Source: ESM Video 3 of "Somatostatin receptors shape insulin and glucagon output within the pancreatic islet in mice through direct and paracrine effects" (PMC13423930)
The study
The authors image calcium and cAMP in alpha and beta cells from mouse islets, intact or dissociated, and test how the delta cell hormone somatostatin (SST) acts on each cell type.

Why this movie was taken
It shows islets dispersed into single cells and small groups, for comparison with intact islets, where beta cells are joined by gap junctions. All islet cells express the calcium sensor GCaMP6s (green, brighter when cytosolic calcium rises); colour does not distinguish cell types. Cells are perfused continuously and filmed with a 20× objective. Labels name the current solution: 5.5 mM glucose for the first 10 min, then 16.8 mM glucose; an amino acid mixture (glutamine, alanine, arginine, 2 mM each) is added from 40 min for 45 min, and 100 nM SST from 60 min for 10 min. Adrenaline (100 nM), used to identify cell types, comes near the end; the last frame is labelled 5.5 mM glucose with 30 mM KCl. The printed clock runs 0 to 135 min. No scale bar is visible in the first or last frame. A flashing warning overlays the opening.

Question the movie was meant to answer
How does calcium in individual dissociated islet cells behave under each solution, and do cells differ from one another?

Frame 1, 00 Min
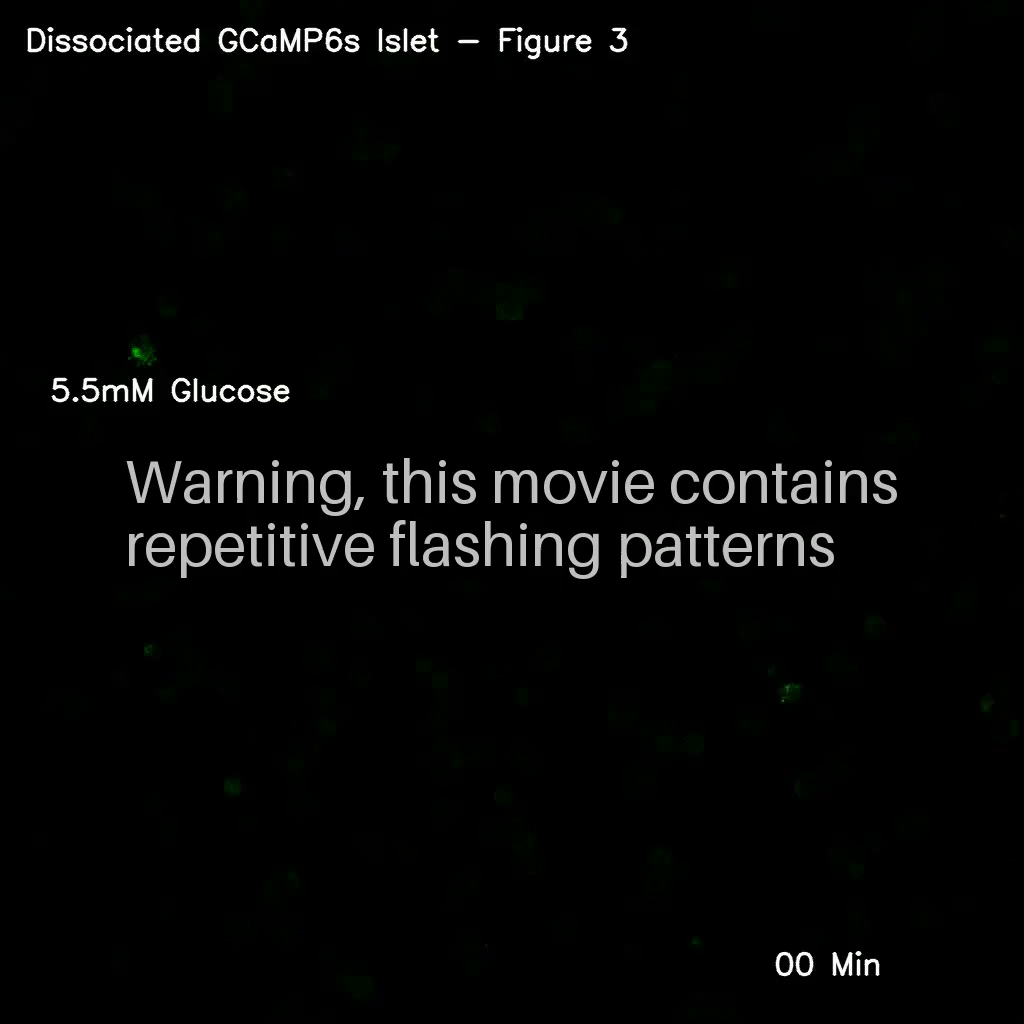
These are mouse islet cells, mainly beta cells with fewer alpha and delta cells, separated from one another and all carrying GCaMP6s, which reports cytosolic calcium. In a beta cell, glucose metabolism raises ATP, closes K-ATP channels and depolarises the membrane, so voltage-gated channels admit calcium and insulin is released. In the intact islet, gap junctions pull beta cells into a shared rhythm. Dispersal removes most of that coupling, along with local delta cell somatostatin, so each cell should reveal its own threshold. The coming glucose, amino acids, SST (which acts through Gi-coupled receptors) and adrenaline (known to excite alpha cells and inhibit beta cells) will test those individual responses.

At 5.5 mM glucose, most cells are at rest: they are barely visible, scattered singly or in small groups, as expected if K-ATP channels still hold beta cells hyperpolarised below their usual threshold of about 7 mM. A handful already have a stronger signal. These may be alpha or delta cells, which can be active at this glucose level, but cells damaged by dissociation, or simply expressing more sensor, could look the same. One frame cannot separate these options or show whether any cell is oscillating.

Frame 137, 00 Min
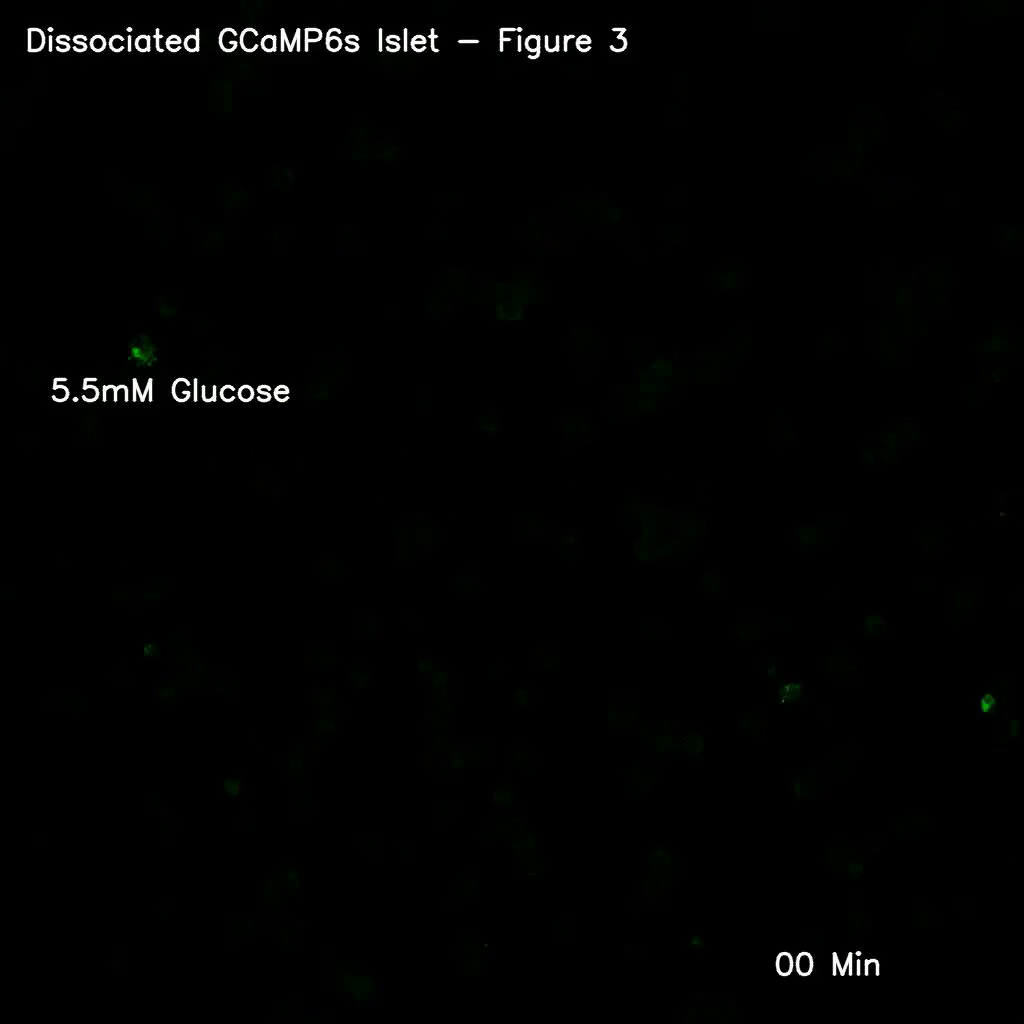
One isolated cell raises its cytosolic calcium while the rest of the population stays at rest. Its GCaMP6s signal climbs from faint to among the strongest in the field in under a minute, and no other cell, including its faint neighbours, visibly follows. A rise this fast and confined to one cell fits a burst of action potentials opening voltage-gated calcium channels, or release from internal stores; the sensor cannot tell these apart. Because glucose is still 5.5 mM, the cell is probably an alpha or delta cell, or a beta cell with an unusually low threshold, and only the later adrenaline test can help decide.

This cell's change argues against fixed sensor expression alone as the cause of its brightness. By contrast, the cell or small cluster that was brightest at the start holds a steady, grainy signal, which high sensor content or dissociation damage could explain.

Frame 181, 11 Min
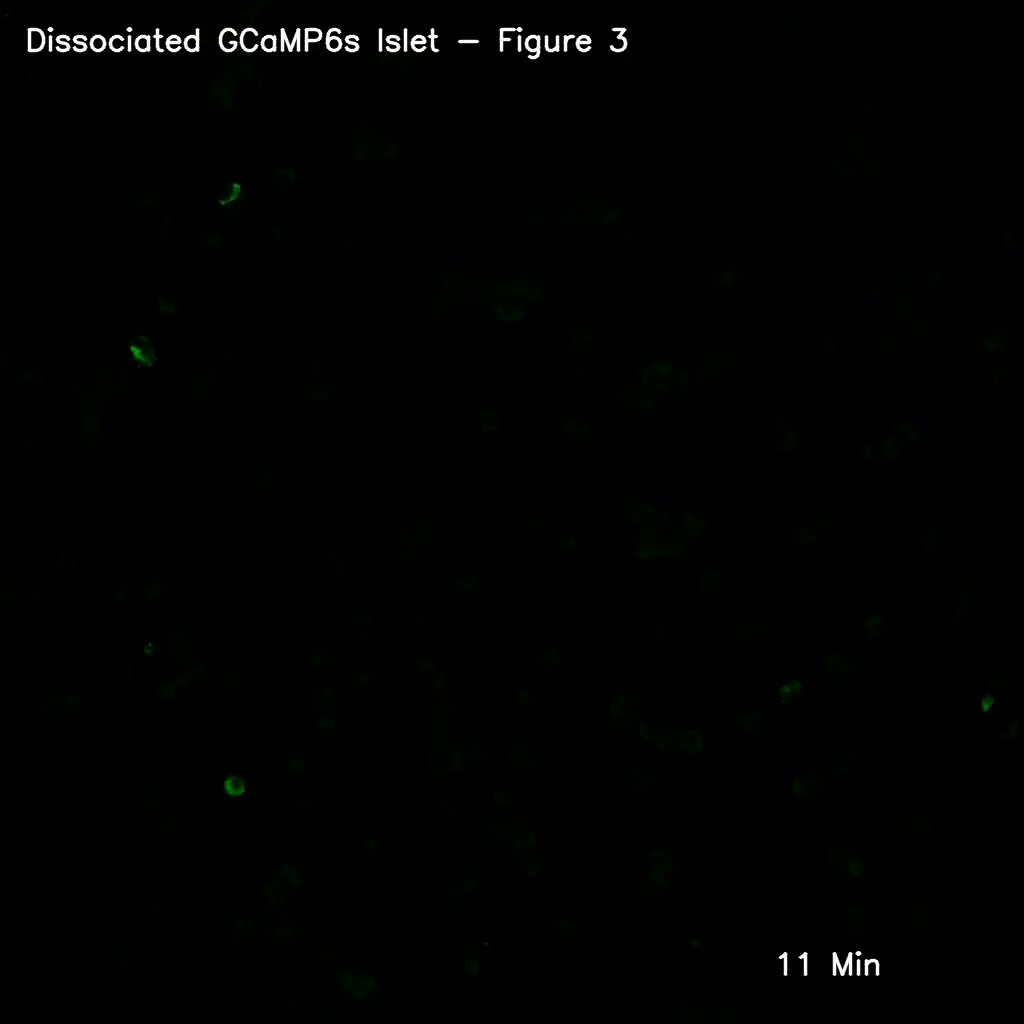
Through the last minutes of 5.5 mM glucose, a few cells fire calcium rises independently, each in its own pattern, while most stay at rest. One single cell rises at about 5 min, holds a plateau for some two minutes, drops by 7.5 min, then repeats this from about 9.5 min and is already falling at 11 min. A crescent-shaped cell instead fires at least seven brief spikes, most gone within half a minute, and a cell at the field's edge pulses almost as briefly. With few gap junctions left, nothing forces them into step. Brief spikes fit short bursts of action potentials, and the plateau a longer depolarisation. These cells are probably alpha or delta cells, or low-threshold beta cells.

In the plateau cell, the signal forms a ring, as expected when GCaMP6s is kept out of the nucleus, and its return to baseline argues against calcium overload from damage. The grainy bright cell or cluster still barely varies.

The 5.5 mM label has gone, so 16.8 mM glucose should be arriving, but the population has not visibly responded. Solution exchange, glucose metabolism and K-ATP closure probably need a few minutes, and the plateau cell's second rise began too early to be credited to glucose.

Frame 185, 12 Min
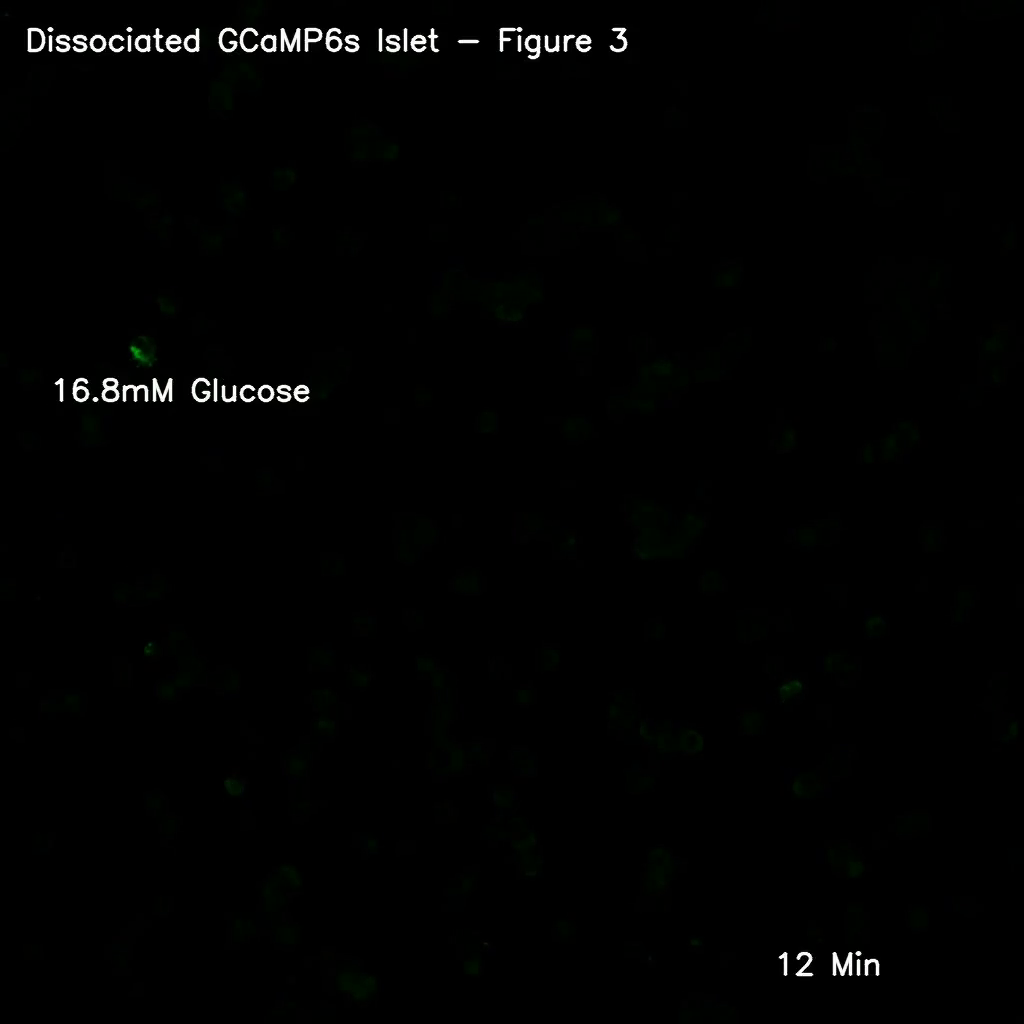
Three of the cells that were firing are all low as the 16.8 mM glucose label appears, while the resting majority also stays low. The crescent-shaped cell falls first; the recurring ring-shaped cell and the cell at the field's edge then drop within the same half minute. Voltage-gated channels have probably closed while pumps clear calcium into the ER and out of the cell.

This near-coincident fall looks like chance overlap. The crescent and edge cells had already been switching on and off every minute or two at 5.5 mM, and the ring-shaped cell was at the end of a second plateau much like its first. Glucose is known to suppress some alpha cells and, in beta cells, to lower calcium briefly through ER uptake before K-ATP closure raises it, but nothing here needs that explanation.

The grainy cell or cluster stays bright, arguing against a general loss of signal. No population-wide beta cell activation is visible yet.

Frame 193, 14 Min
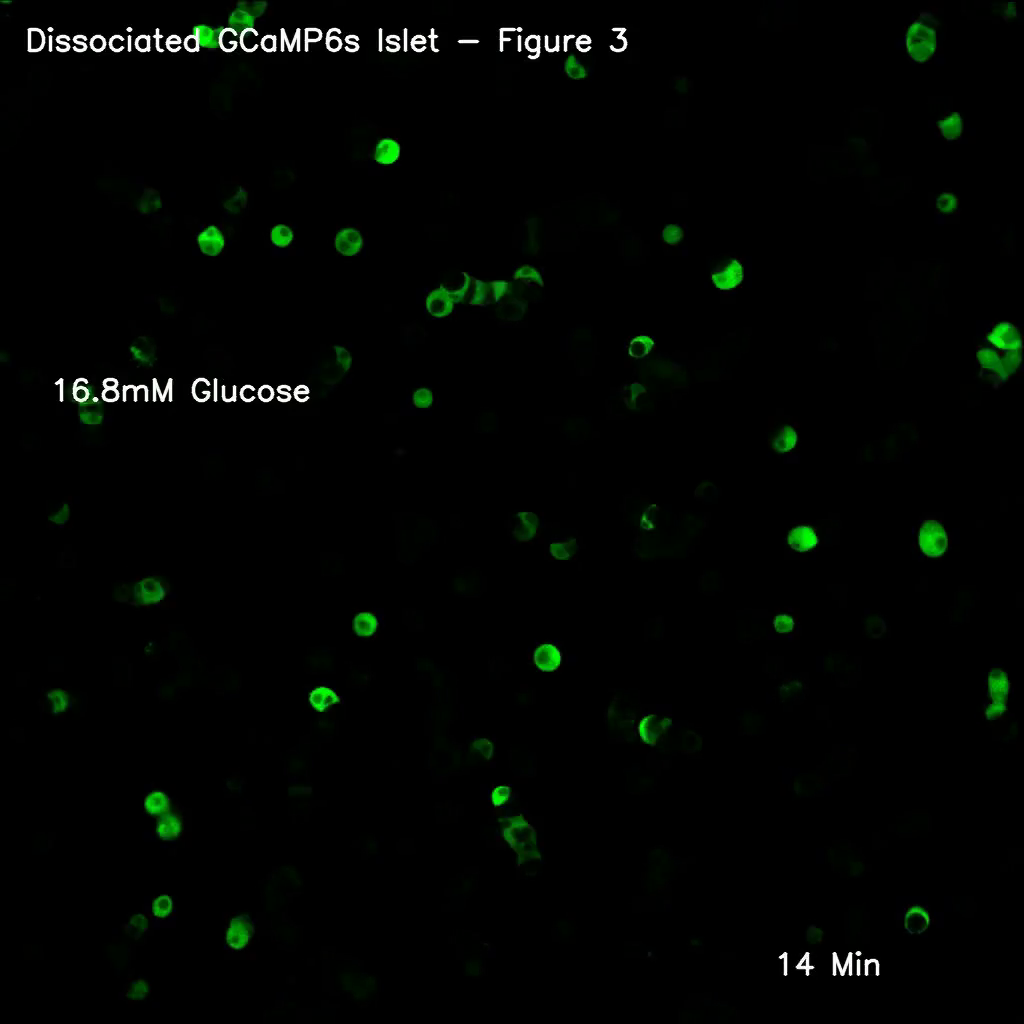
The beta cells are now very probably answering glucose. About two minutes after the 16.8 mM label appears, eight or so scattered cells raise cytosolic calcium, and about a minute later several dozen have joined them. The delay fits the time needed to metabolise glucose, raise ATP and close K-ATP channels, after which depolarisation opens voltage-gated calcium channels. The GCaMP6s signal fills the cytoplasm around darker nuclei.

The early responders are mostly isolated and far apart, and no wave crosses the field. The near-synchrony therefore probably reflects a shared stimulus acting on separate cells, with the staggered start reflecting differing thresholds or metabolic rates. In the touching groups that are now raised, residual gap junctions could help recruit neighbours.

Many faint cells, and some that were visible before, do not respond; these could be alpha cells, slower beta cells or damaged cells. The grainy cell or cluster gains no signal either, arguing against a general brightening of the image.

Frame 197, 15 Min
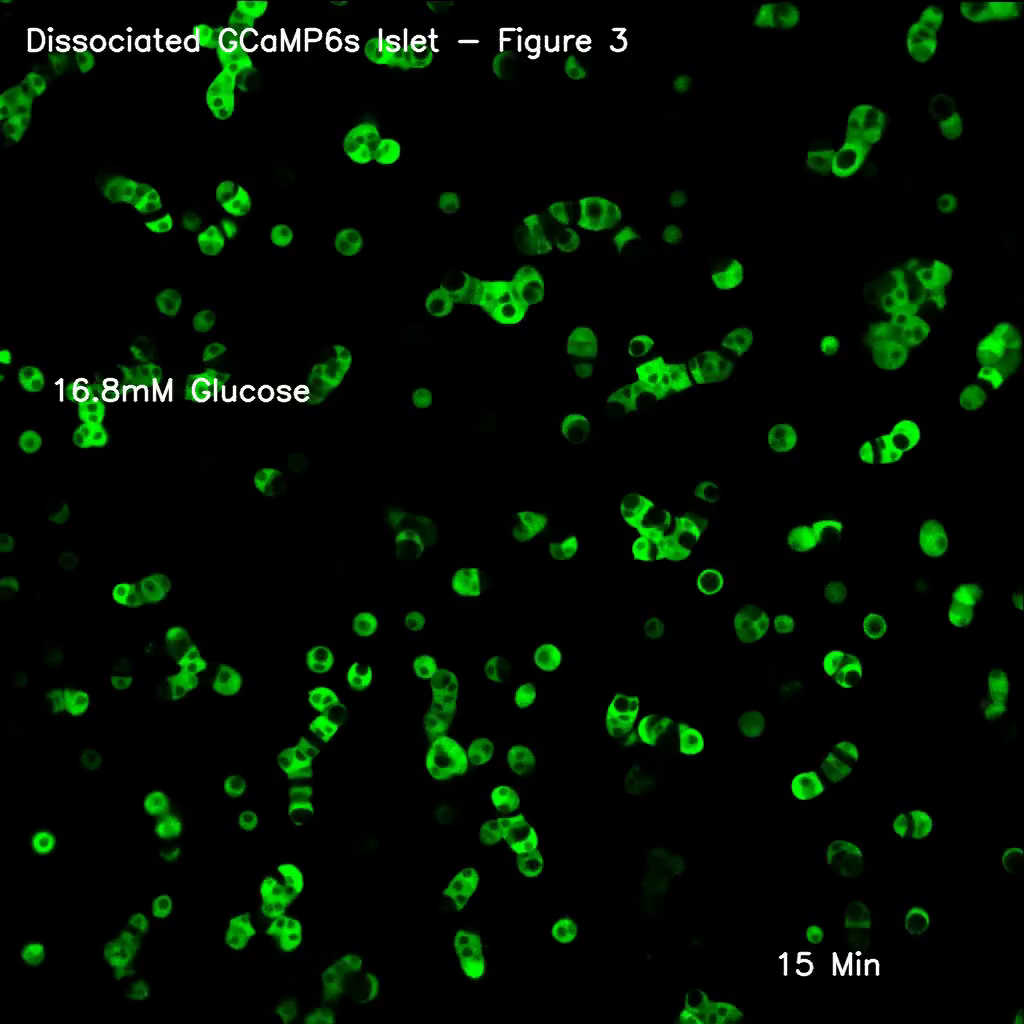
Most of the remaining beta cells have now probably crossed their glucose threshold and raised cytosolic calcium. Within about one minute, cells and groups with a raised GCaMP6s signal go from about a fifth to about four fifths of the field, so most of the 14 min non-responders that could have been alpha or damaged cells look more like slower beta cells. A typical region climbs in half a minute to a minute. That steepness fits voltage-gated channels opening regeneratively once closing K-ATP channels have depolarised each membrane far enough. Early responders stay raised with little further brightening, which argues against a focus or gain change.

Isolated cells join from all over the field with no clean front, so a shared glucose stimulus still explains the timing best. Within groups, calcium rises in stages: one central chain lights up in its middle before neighbours farther along join. Residual gap junctions could do this, but so could differing thresholds. Dark cells pressed between bright ones stay low, perhaps alpha or delta cells, or unresponsive beta cells.

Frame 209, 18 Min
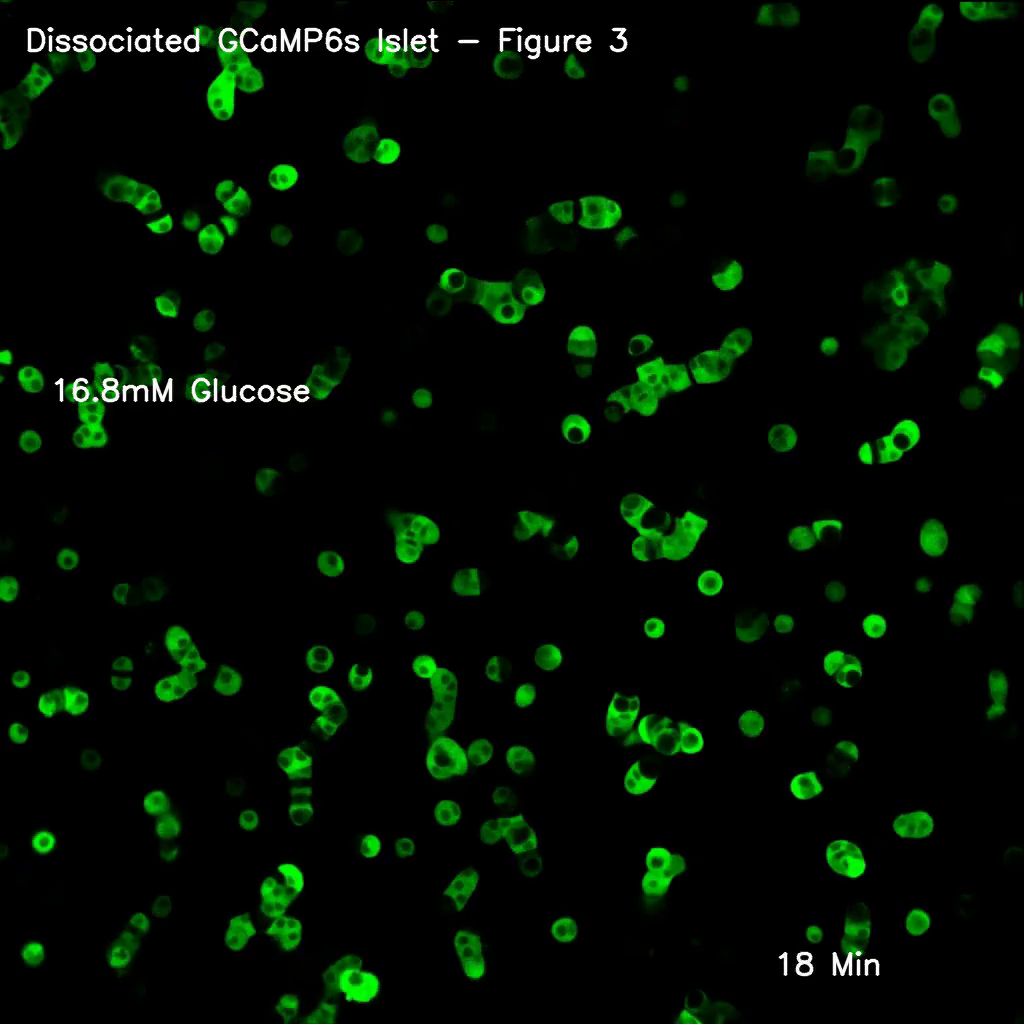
The last glucose responders, probably slow beta cells, raise their calcium while some earlier ones come down, so the shared onset is giving way to individual time courses. Most latecomers join by 16 min, including a nearly invisible trio that becomes one of the strongest groups; a few isolated cells follow at about 17 min. Some cells I described as dark between bright neighbours have now joined, so those were slow rather than unresponsive.

Several isolated cells that had only a bright rim at 15 min now have signal through the cytoplasm. That fits calcium entering across the plasma membrane and spreading inward, and favours channel entry over store release.

The decline is gradual and usually partial, while late responders hold steady, which argues against bleaching. ER uptake, calcium-channel inactivation and potassium-channel activity could all contribute after the first peak. In one touching group, a large partner dims while its neighbour stays raised, suggesting weak coupling. It is too early to call this oscillation.

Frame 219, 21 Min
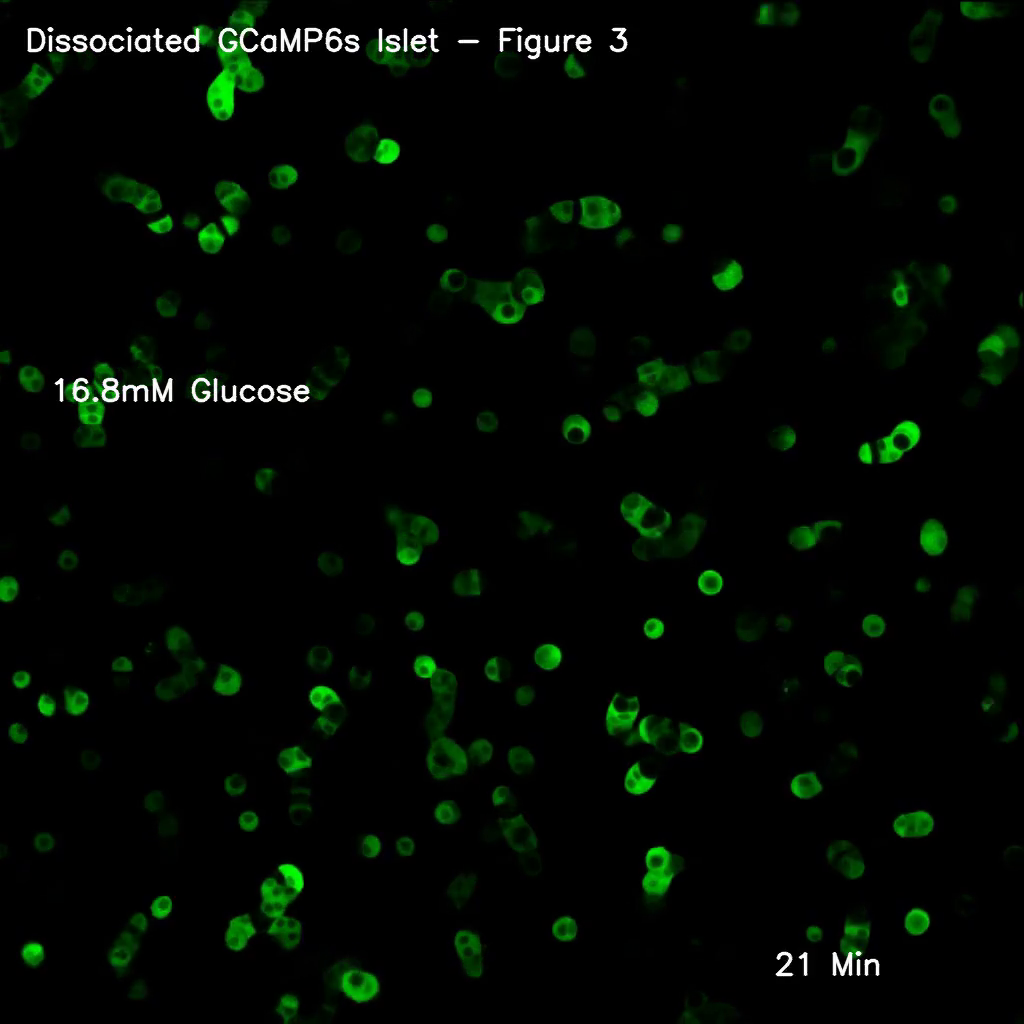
Many beta cells are probably leaving their first-phase glucose response: cytosolic calcium falls in much of the population while glucose stays at 16.8 mM. Some touching groups and single cells fade almost to rest, but others stay strongly raised, so this is not bleaching or glucose withdrawal. Refilled ER stores, calcium-channel inactivation and potassium-channel activity could let the membrane repolarise, each cell at its own time.

Coupling looks patchy. Much of one long chain dims together, mostly between 19 and 20 min, as residual gap junctions would allow, though similar intrinsic timing could do the same. Yet a cell along its edge stays raised and a small one at its end brightens as the chain falls. In another group, the lower cells drop while an upper partner holds its signal.

A few isolated, previously faint cells also rise now, perhaps slow beta cells or other types firing independently. Repeated cycles would be needed to call this oscillation.

